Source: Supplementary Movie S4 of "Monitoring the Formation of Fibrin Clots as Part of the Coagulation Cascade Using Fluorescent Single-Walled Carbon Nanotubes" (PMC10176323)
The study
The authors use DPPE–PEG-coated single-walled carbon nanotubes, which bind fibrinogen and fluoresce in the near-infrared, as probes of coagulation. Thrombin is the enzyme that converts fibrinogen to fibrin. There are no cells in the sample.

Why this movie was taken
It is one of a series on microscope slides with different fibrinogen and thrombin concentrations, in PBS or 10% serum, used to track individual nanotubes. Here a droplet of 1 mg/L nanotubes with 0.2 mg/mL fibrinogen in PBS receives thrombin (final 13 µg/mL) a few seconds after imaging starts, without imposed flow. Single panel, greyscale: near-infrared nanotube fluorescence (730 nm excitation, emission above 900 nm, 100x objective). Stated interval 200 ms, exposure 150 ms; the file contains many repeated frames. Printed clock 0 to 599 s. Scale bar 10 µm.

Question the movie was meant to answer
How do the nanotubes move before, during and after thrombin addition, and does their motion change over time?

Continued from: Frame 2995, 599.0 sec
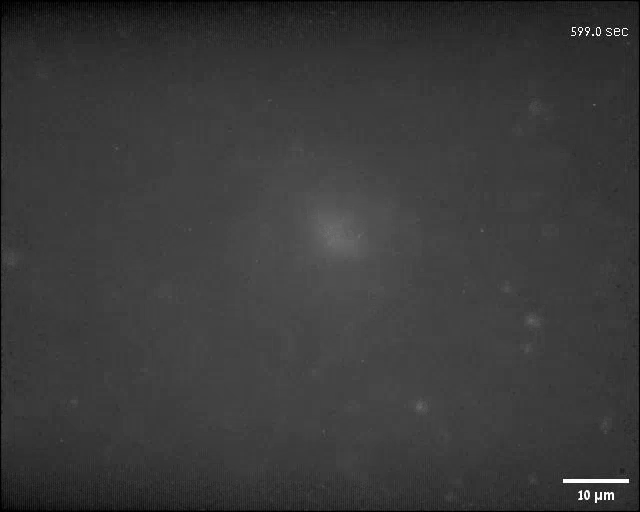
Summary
Thrombin removes fibrinopeptides from fibrinogen, letting the monomers assemble into protofibrils and then a fibrin network. Fibrin is dark here, so fibrinogen-binding nanotubes report it only through their motion.

From 0 to 23 s about 34 nanotubes were in focus, moving freely and typically stepping about 2.5 µm each second. At 24 s the background dropped by a quarter within a second, almost certainly the thrombin addition: four companion movies dim in the same way at 22 to 25 s. No sudden arrest followed. Instead, the nanotubes in this plane slowed gradually, to steps of about 1.9 µm at 61–120 s, 1.3 µm at 254–330 s and 1.15 µm at 392–468 s. Over the same minutes their number fell steadily, to about 18 by 61 s, 7 by 179 s and 1 by 531 s. Between 534 and 540 s the focus moved onto a layer of already fixed nanotubes. About seventeen then held their places, most to within about 0.1 µm, until 599 s.

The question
The nanotubes' motion does change with time. Before addition they diffuse freely. In the first half minute afterwards they do so almost unchanged, so there is no immediate field-wide gel. Over the next minutes those still in the liquid lose about two thirds of their diffusion coefficient, from roughly 1.6 to 0.5 µm²/s, without being caged. At the end a separate layer is fully immobile. No nanotube is seen going from mobile to fixed, and the focus change hides when the layer formed.

Slowing is what fibrin growth should cause: other work reports that such nanotubes slow as the clot progresses (PMC11492180). Yet the loss of the fastest nanotubes from view could contribute, and fibrin cannot be separated from glass adsorption in the fixed layer. In one companion movie the same addition stopped nearly all nanotubes within seconds, whereas in three others they kept stepping 2 to 3 µm throughout, so the outcome varies between droplets.

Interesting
First, slowing and loss went together without a gel. Fibrinogen at 0.2 mg/mL lies below the roughly 0.36 mg/mL under which stable clots were hard to form in other work (PMC13749047). Thrombin may have made soluble protofibrils and small clumps that load the nanotubes and carry them off, leaving liquid behind. I have moderate confidence in the slowing and low confidence in this cause. A thrombin-free droplet and one with the polymerisation blocker GPRP, tracked the same way, would test it.

Second, the final nanotubes were held more tightly than loose caging would predict. Binding through the fibrinogen coat, to fibrin or to glass, seems likelier than a cage. I am confident of the arrest, but not of its cause or its date. Focus-locked z-stacks with labelled fibrinogen, passivated slides and nanotubes with a non-binding coat would separate these.

Third, the background fell at the addition while single nanotubes stayed as distinct. Dilution, a changed droplet depth or stray light is likeliest; a chemical effect on nanotube emission is possible but speculative. Adding matched buffer or inactivated thrombin, while recording raw single-nanotube intensities, would decide.

